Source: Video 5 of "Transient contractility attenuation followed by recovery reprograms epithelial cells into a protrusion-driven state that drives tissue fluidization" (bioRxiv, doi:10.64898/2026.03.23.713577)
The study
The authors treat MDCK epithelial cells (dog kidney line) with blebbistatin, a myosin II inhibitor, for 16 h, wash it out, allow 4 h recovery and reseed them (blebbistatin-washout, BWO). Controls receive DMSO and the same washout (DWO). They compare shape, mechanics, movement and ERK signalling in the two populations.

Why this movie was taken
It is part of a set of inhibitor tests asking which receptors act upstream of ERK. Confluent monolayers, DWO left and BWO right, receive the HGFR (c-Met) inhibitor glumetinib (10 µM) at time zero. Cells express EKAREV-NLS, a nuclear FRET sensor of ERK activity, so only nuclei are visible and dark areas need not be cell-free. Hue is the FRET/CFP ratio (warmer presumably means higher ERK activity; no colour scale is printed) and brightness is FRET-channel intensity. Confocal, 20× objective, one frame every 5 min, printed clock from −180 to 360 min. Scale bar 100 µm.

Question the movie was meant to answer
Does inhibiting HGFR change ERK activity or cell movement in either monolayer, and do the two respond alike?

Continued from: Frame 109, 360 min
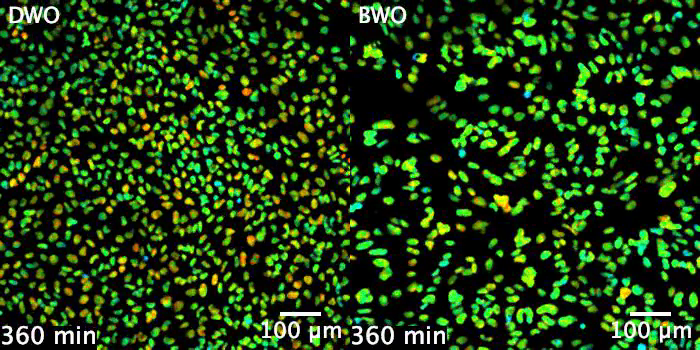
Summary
MDCK cells switch ERK on through receptor tyrosine kinases, and phosphatases keep switching it off, so nuclear ERK activity reflects the current balance. Over the three-hour baseline, both sheets pulsed locally. The blebbistatin-washout sheet was sparser, with many large or lobed nuclei and a higher FRET ratio, and its nuclei streamed together at about 25 µm/h; the dense control moved at about 16 µm/h with little common direction. Glumetinib arrived at 0 min, with a joint shift of both fields that was probably dish movement and a small one-frame ERK step in the control. Washout nuclei of all sizes then lost ratio, starting by 5 min and falling widely by 20 min. The sheet stayed near this lower level to 360 min, so neither feedback relief nor other receptors visibly restored the lost drive. Residual pulses continued, including a patch about 250 µm long at 210–230 min. Washout nuclei also slowed to about 15 µm/h within an hour and stayed slow; their shared direction faded and later reversed. Control cells kept pulsing slightly below their baseline.

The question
HGFR inhibition lowers ERK activity and cell speed in blebbistatin-washout cells, with only small changes in controls, so the two respond differently. High-ratio washout nuclei fall from about a quarter to 1% within 35 min, and 96% of followed nuclei drop by 40 min. Control nuclei shift about a fifth as far on the display scale, partly in one frame at addition, so handling may contribute. Speed falls by about 40% in the washout sheet and 11% in the control. HGFR therefore probably supplies much of the washout cells' extra ERK drive and motility. In the study's untreated washout movie, ERK only drifts slowly and fast movement continues; under the EGFR inhibitor erlotinib, washout cells slow by only about 10%. Limits are one field per condition, an uncalibrated ratio display, no vehicle-treated washout sheet here, a stream already losing direction before the drug, and possible off-target effects at 10 µM.

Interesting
1. An ERK pulse filled about 250 µm of washout sheet within 5–10 min despite HGFR block. That is at least 25 µm/min, whereas ERK relay in MDCK cells runs at about 2–4 µm/min (PMC10945702). A fast shared trigger, perhaps a calcium wave or a signal from a dying cell, is a guess. The pulse is fairly certain; its direction and cause are not. Image ERK with calcium every 15–30 s, add EGFR or ADAM17 inhibitors, and kill single cells by laser.

2. Speed fell with ERK, but collective alignment returned in a new direction. HGFR may set how fast these cells crawl more than whether they coordinate. The slowing is clear; the link between block and reversal is not, since streaming had already begun to lose direction. Track many fields with a vehicle control, and compare a MEK inhibitor with glumetinib.

3. HGFR dependence occurs in the sparser sheet, and small, large and lobed nuclei responded alike, so ploidy or size is unlikely to decide it. Spreading or low density, rather than a lasting effect of myosin inhibition itself, could raise HGFR signalling. The density difference is clear; its role is a guess. Compare density-matched sheets, measure phospho-Met, test HGF-neutralising antibody, and add membrane and DNA labels to separate multinucleate cells from touching neighbours.

